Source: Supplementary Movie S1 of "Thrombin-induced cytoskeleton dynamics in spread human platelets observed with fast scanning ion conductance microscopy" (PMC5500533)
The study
The authors isolate platelets from the blood of healthy volunteers, let them adhere and spread on a culture dish, and record their surface topography without touching them, to test how activation agonists and cytoskeleton inhibitors affect platelet morphology over time.

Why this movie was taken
It compares spreading in two conditions. Left (a, "Unstim."): a platelet given no agonist before it met the surface. Right (b, "Thrombin"): a different platelet, stimulated in solution with 0.5 U/mL thrombin before contact with the surface. There is no fluorescent marker: colour is height, from dark blue (low, the dish) through brown to white (high), on a 0 to 1.0 µm scale. The printed clock runs from 3 to 30 min; time zero is contact with the surface. There are 69 frames, so about 24 s per frame if evenly spaced. Each image is built up by scanning, typically in about 17 s, so it is not an instantaneous snapshot. Scale bar 2 µm.

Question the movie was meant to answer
How do the outline, area and height of each platelet change over time after contact with the surface, and do the two conditions differ?

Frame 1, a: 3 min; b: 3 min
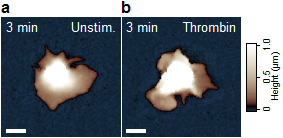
Platelets are anucleate blood cell fragments that plug wounds by changing shape. At rest, a ring of microtubules and a spectrin-actin skeleton hold them as small discs. Adhesion, largely through integrins such as αIIbβ3, or soluble agonists can trigger actin assembly into filopodia and lamellipodia, while myosin II contracts the interior. Thrombin acts through PAR1 and PAR4, raising calcium and activating RhoA, so it drives both contraction and granule release. The experiment asks whether this prior signal changes how a platelet then spreads. "Unstimulated" means only that no agonist was added, because the surface itself can activate.

By 3 min both platelets have left the disc shape and are spreading, each roughly 6 to 7 µm across. The unstimulated one has pushed a broad, nearly continuous thin sheet to one side of a compact central mound, with a few short spikes where the sheet is narrow. The thrombin-treated one has instead extended separate rounded lobes and pointed projections around a larger, angular mound, leaving gaps between them. Its bulkier body probably reflects stronger contraction or less volume yet moved into the sheet, but one cell per condition cannot settle this. Both mounds exceed the 1 µm scale, so their true peak heights are hidden.

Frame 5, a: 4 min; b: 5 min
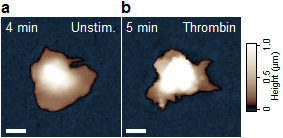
The unstimulated platelet is turning a spiky edge into a continuous lamellipodium while its body drains into the sheet. Thin membrane fills the gaps between its short spikes, the pointed lower margin broadens into a smooth arc, and only one finger beside a narrow cleft persists. Arp2/3-driven branched actin probably fills in between filopodia as new integrin contacts hold the gains. The region above 1 µm halves, from about 4 to 2 µm², and its flanks slope more gently, so spreading and flattening go together.

The thrombin-treated platelet is busier but gains no ground, staying near 23 µm². Its large rounded lower lobe gives way to a ragged, spiked margin within one scan step, the upper lobe is repeatedly reshaped, and the side sheet hollows between two tips that probably mark firmer adhesions. The mound rounds up but stays broad and above 1 µm. Protrusions that form and fail suggest actin-driven edges that extend and then lose their weak anchorage; RhoA–myosin contraction might help pull them back, and blebbing could also explain the rounded lobes. Height alone cannot distinguish these.

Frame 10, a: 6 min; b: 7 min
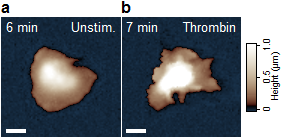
The thrombin-treated platelet now begins to gain ground, so its earlier churning was not a failure to spread. It throws out several pointed, filopodium-like projections along its upper margin; thin membrane then widens and fills between them, and by 7 min a broad, ragged lobe replaces the spikes. The hollow between its two side tips also fills, with the tips roughly in place, which supports the idea that they are firmer adhesions. Rac- and Arp2/3-driven actin probably webs between anchored filopodia. The area above 1 µm shrinks by about a third as the sheet grows, consistent with body contents moving outward. The lower edge stays cleft and keeps reshaping, so local retraction still competes with protrusion.

The unstimulated platelet keeps advancing, but more slowly, from about 26.5 to 28.7 µm². It rounds off its upper spike and absorbs most of the finger beside the cleft, so much of the gain is gap filling. Meanwhile its mound sinks into a lower, elongated ridge with only a small patch still above 1 µm. Spreading and flattening therefore still run together, probably as body contents redistribute into the sheet.

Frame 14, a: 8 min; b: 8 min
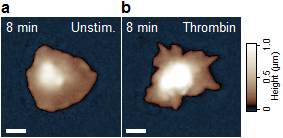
The thrombin-treated platelet repeatedly loses and rebuilds its sheet around a few persistent points. The upper lobe I described as filling in proves temporary: it draws back within about one scan, leaving pointed projections, and thin membrane then regrows between some of them. The left margin similarly pulls in almost to the thick body before a sheet re-extends. Local retraction alternating with actin-driven protrusion would explain this. The upper side tip largely holds, as expected of firm adhesion, but the lower one rounds into a lobe before sharpening again, so its anchorage is less certain. Below, two protrusions meet around the cleft, briefly enclose bare dish, then close it. The mound broadens and recompacts while staying above 1 µm, so it shows no steady flattening here.

The unstimulated platelet seals its last cleft into a smooth edge and keeps spreading, gaining about a tenth in area to reach 32 µm². Its ridge drains from one end into a smaller, off-centre summit, which now drops below 1 µm, to about 0.9 µm. Its full height is therefore visible for the first time, and outward growth and collapse of the body are still proceeding together.

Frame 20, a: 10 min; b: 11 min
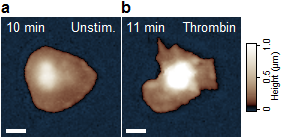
The thrombin-treated platelet begins converting one ragged side into a stable-looking sheet while its other edges keep failing. Its lower margin swells into a rounded lobe, loses its spikes and cleft, and by 11 min forms a broad, smooth lamellipodium, probably as branched actin and new adhesions fill in between the projections. Elsewhere membrane is gained and lost: the left margin fills, then pulls back nearly to the body, and the lower side edge bulges, then withdraws with a raised rim. Such thickened rims suggest ruffling, where poorly attached membrane lifts and is swept inward. The upper spike stays in place as its surroundings retreat, so it is probably well anchored, whereas the upper side tip rounds and shortens, weakening my claim of firm adhesion there. The mound compacts from oblong to rounder, still above 1 µm.

The unstimulated platelet is finishing its main spreading and flattening together. Its secondary hump merges away, the remaining summit settles just under 0.9 µm, and its edge rounds while area rises only about 6%, to 34 µm².

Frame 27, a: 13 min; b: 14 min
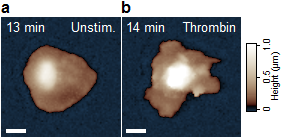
The thrombin-treated platelet gains sheet on one flank while continuing to dismantle others. The deep bay between its upper spike and lower lobe fills by 13 min and stays filled at 14 min, so thin membrane now surrounds more of the mound, probably because branched actin advanced between two anchored regions. The lower lobe I called stable-looking was not: its neck narrows, a cleft cuts in beside it, deepens and then widens into an open notch, and the lobe ends as a tapered projection. The far side sheet repeatedly hollows between two tips and refills, with raised patches at its margin that fit ruffling or local contraction. The upper spike persists through most of this, then gives way to a rounded lobe, so its anchorage was long-lived rather than permanent. The mound stays above 1 µm, but that region shrinks by about a third while the outline grows slightly, the first sustained sign here that the body is lowering.

The unstimulated platelet is nearly static, its smooth outline and summit of about 0.9 µm changing little. Protrusion and retraction are probably close to balanced there, whereas the thrombin-treated edge is still turning over vigorously.

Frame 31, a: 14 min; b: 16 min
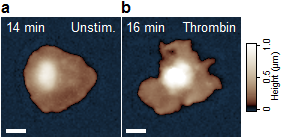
The thrombin-treated platelet redirects its spreading toward its lower flank. The tapered lower projection broadens into a large rounded lamellipodium, and the notch separating it from the side sheet largely fills, probably through branched actin assembly and new integrin contacts. The flank above it loses ground, so the filled bay I described was temporary: membrane draws back almost to the mound.

At the top, the rounded lobe recedes around a thin spike, which probably stays as an anchored remnant. A cleft deepens beside it, then the sheet closes over the mouth, leaving a small pit near dish level. This is probably a gap being enclosed by converging protrusions rather than a tear. The far side sheet fills between its tips and hollows again.

The area above 1 µm becomes rounder and slightly smaller, with a sloping shoulder, hinting that body contents are moving outward, though its peak remains hidden.

The unstimulated platelet holds its outline and low summit, consistent with near-balanced edge activity.

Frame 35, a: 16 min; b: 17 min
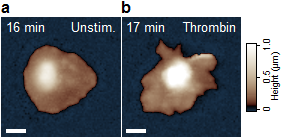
The thrombin-treated platelet swaps sheet between flanks, and each gain is made by filling between points. Along its upper side, pointed projections appear, thin membrane fills between them into a broad sheet, and that sheet's upper edge then draws back slightly and thickens into a tall rim. This fits ruffling, with poorly attached membrane lifting and being pulled inward, probably by actin flow, although movement during the scan could sharpen the edge. Below, a tapered projection with a ridge running from the body is absorbed into a wide lamellipodium, and the deep notch beside it fills last.

The upper lobe meanwhile shrinks to two points, but its thin spike stays in place, supporting firm anchorage. The enclosed pit disappears within one scan, consistent with a closing gap. The mound changes shape without clear flattening, so my hint of outward drainage remains unconfirmed.

The unstimulated platelet keeps its outline, and its summit lowers at most slightly.

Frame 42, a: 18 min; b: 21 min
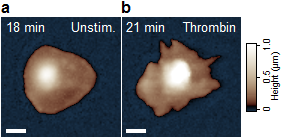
The thrombin-treated platelet sweeps raised membrane from its edge back toward its body, the strongest support so far for ruffling. The tall rim on its upper side sheet shortens, moves inward and merges with the mound by 18 min, leaving thinner sheet behind. Near 20 min a smaller raised flap on the lower side edge gives way to a patch further in, then fades. Retrograde actin flow probably carries this weakly attached membrane. Myosin II may help, but in another recording of the study a thrombin-treated platelet still raised an edge rim and drew it inward with blebbistatin present. The rim's inward travel makes a pure scan artefact less likely.

The sheet regrows meanwhile. The two upper points fill into a lobe that curls, narrows, then broadens, and the bay beside it closes by 21 min. The opposite flank notches and refills. The area above 1 µm ends somewhat smaller, with a sloping shoulder, hinting again at outward redistribution.

The unstimulated platelet smooths its outline and creeps outward by only 2 to 3%. Its elongated summit rounds up, narrows and rises, from about 0.87 to 0.95 µm. Flattening has therefore not just stopped but slightly reversed at the peak, perhaps as its interior contracts or gathers toward the centre.

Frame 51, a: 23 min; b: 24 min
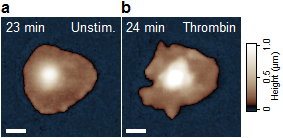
The thrombin-treated platelet completes a sheet along the flank that has repeatedly hollowed and refilled. Its bay deepens between two pointed tips, then thin membrane fills it within about a minute, leaving a smooth convex edge by 24 min. Branched actin probably advanced between anchored tips again, though earlier fills here did not last. The opposite flank loses ground as a deep cleft opens, and the lower margin alternates between rounded lobes and tapered projections. Brief raised patches near the edge fit continuing ruffling.

The mound's area above 1 µm shrinks again, from about 2 to 1.5 µm², leaving broad, sloping shoulders and a short-lived ridge into the sheet. This strengthens the case for contents moving outward, although the peak remains hidden.

The unstimulated platelet changes little: its area creeps up by about 3% and its rounded summit holds just under 1 µm, consistent with nearly balanced edge activity. Its upper edge looks ragged in one 20 min scan, with specks on the bare dish beside it, and its lower edge looks ragged and pitted in the next. Both are smooth again afterwards, so this is a recording disturbance rather than retraction.

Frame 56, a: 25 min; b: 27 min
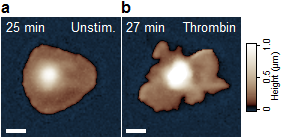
The thrombin-treated platelet dismantles the flank it had just completed, then rebuilds it. The smooth side edge draws back to a pointed tip and then a notched margin with a small raised knob by 26 min. A broad sheet regrows within about one scan, and its upper edge then pulls in and thickens into a rim, as in earlier ruffling. A ridge runs from the body to the lower side tip, which lengthens as the sheet beside it notches. This is probably an actin bundle under tension to an adhesion, though membrane folding could look similar.

On the opposite flank, a lobe fills the old cleft while a bay opens above it and then closes.

The mound loses its sloping shoulders and its area above 1 µm grows again, so the shrinkage I took as outward drainage was at least partly reversible; renewed myosin contraction could explain this.

The unstimulated platelet keeps its outline and low summit, so active remodelling still separates these two cells.

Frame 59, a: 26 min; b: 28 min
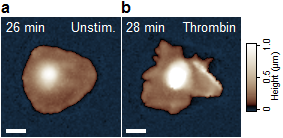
The thrombin-treated platelet folds back the side sheet it had just rebuilt, the clearest ruffling-like episode so far. The sheet's upper edge draws down and rises into a rim reaching about 1 µm, which over the next two scans lengthens and swings inward, ending as a diagonal ridge toward the lower side tip. Retrograde actin flow probably lifts and pulls in weakly attached membrane here, with or without help from myosin. A low, spiky fringe remains outside the ridge; one spike holds its place as the sheet beside it retreats, suggesting an anchored remnant, though new protrusion could contribute.

The lower side tip shortens and rounds as its radial ridge disappears, weakening my idea of a tensed actin bundle held by a firm adhesion. Elsewhere membrane advances: the gap between the two upper projections fills, and the lower cleft closes into a continuous margin. These gains do not make up for the folded sheet, so total area falls by about 6%. The mound stays above 1 µm without clear flattening.

The unstimulated platelet holds its outline and its summit, still close to 1 µm.

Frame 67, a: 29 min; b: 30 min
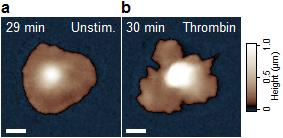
The thrombin-treated platelet completes its ruffle by folding the raised membrane into its body. The diagonal ridge collapses into a thick patch near the lower side tip, which by 29 min lies against the mound and by 30 min has merged with it, probably carried by retrograde actin flow. The area above 1 µm widens toward that flank, from about 2.5 to 3.1 µm², so a returning ruffle can add to the body. It does not explain the mound's earlier regrowth, which came before this rim formed. New thin sheet fills the vacated flank and restores the lost area, while the upper side spike stays rooted and thins into a filopodium-like process, consistent with anchorage. The opposite flank smooths, then a deep cleft opens beside the upper lobe. Its stillness at 30 min is a held final image, not arrest.

The unstimulated platelet gains only a shallow dent in its upper margin; its area and its narrow summit near 1 µm barely change. It thus did most of its spreading and flattening early and then nearly stabilised, whereas the thrombin-treated one keeps a tall body and a ragged, fluctuating edge. One cell per condition cannot establish a general difference.

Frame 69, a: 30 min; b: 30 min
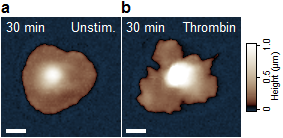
The unstimulated platelet is still turning over its edge, but only on a fine scale, so its late steadiness is a balance rather than an arrest. Along the upper margin the shallow dent partly fills as the adjoining side pushes out a blunt corner. That corner then rounds off and the dent reopens beside a smooth, slightly bulging shoulder. These shifts are only about 0.1 to 0.2 µm, and the rest of the outline, the area and the low summit are essentially unchanged. Small bursts of actin assembly are probably matched by local retraction, with adhesions around the remaining margin holding the spread shape, although scan-to-scan error could account for part of such small movements. The dent I described is therefore a fluctuation, not the start of a sustained retraction.

The thrombin-treated platelet's image is held, so it adds nothing new. Its last recorded state, a tall body with a cleft, spiky edge, still contrasts with this flatter, smoother cell.

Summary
Platelets spread by pushing actin-based projections and thin sheets outward, anchoring them through integrins, while body contents move outward. The movie shows shape and height, so these molecular roles are inferred.

The unstimulated platelet was already spreading at 3 min, with short spikes beside a broad sheet. By 8 min it had filled its gaps into a smooth margin and grown from about 23 to 32 µm². Its mound sank at the same time, dropping below 1 µm by about 7 min and to just under 0.9 µm by about 10 min. Afterwards its edge crept slowly outward to about 37.5 µm², while from about 17 min its summit narrowed, rounded and rose again to nearly 1 µm.

The thrombin-treated platelet repeatedly filled sheet between pointed projections, then lost it. Raised rims formed and moved inward, merging with the body around 18 min and again at 28–30 min, as ruffles do. It gained nothing before 5 min, but then grew from about 23 to 38 µm² while its body stayed above 1 µm. Actin turnover probably drives this. Myosin II looks less essential: in the study's companion recordings a thrombin-treated platelet kept ruffling in blebbistatin, whereas edges nearly froze in cytochalasin D and in two dynein inhibitors. Elsewhere, blebbistatin abolished platelet traction without preventing spreading [PMC10877441].

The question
The movie answers this clearly for these two platelets, but only partly for the conditions. Both ended with nearly the same area, about 37.5 and 38 µm² (3, 8, 16 and 30 min). The difference lies in the edge and the body. Between successive scans the thrombin-treated platelet exchanged outline equal to about 16 to 18% of its area, against 3 to 5% for the unstimulated one. The unstimulated outline became smooth; the thrombin-treated one stayed cleft and spiky. The unstimulated peak settled at 0.9 to 1.0 µm, whereas the thrombin-treated region above 1 µm shrank from about 6.6 to 1.5 µm² by 24 min, then regrew to about 3 µm² (3, 8, 17, 24 and 30 min). The saturated scale hides its peak, and one platelet per condition cannot establish an effect of thrombin. A companion recording supports one: when thrombin was added to a smooth, fully spread platelet, edge change rose from about 2.5 to 12% per scan, and its body rose toward 1 µm as its area shrank.

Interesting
First, the thrombin-treated platelet carries raised membrane from its edge into its body, possibly recycling membrane and actin from poorly attached sheet. The last ruffle widened the body as it merged. I am confident of the inward movement, less so of the mechanism. Faster scanning with labelled actin, plus Arp2/3 and dynein inhibition, would test it.

Second, some of its pointed projections outlast the sheet around them and seem to guide refilling, suggesting adhesions that template new lamellipodia. Confidence is moderate, because several tips later rounded or shortened. Combining height maps with labelled talin or vinculin, while partly blocking αIIbβ3, would show whether adhesions predict where sheet returns.

Third, the unstimulated platelet's summit rises again late while its thin margin still creeps outward and its sheet thins, so late body shape is not simply the reverse of edge advance. Its measured volume also falls by at least a tenth by 11 min, a minimum because early heights are cut off. The sequence is clear in this cell, but its cause is unknown; water loss, internal contraction or reorganising microtubules could contribute. Unsaturated height maps with myosin or microtubule drugs could separate these.

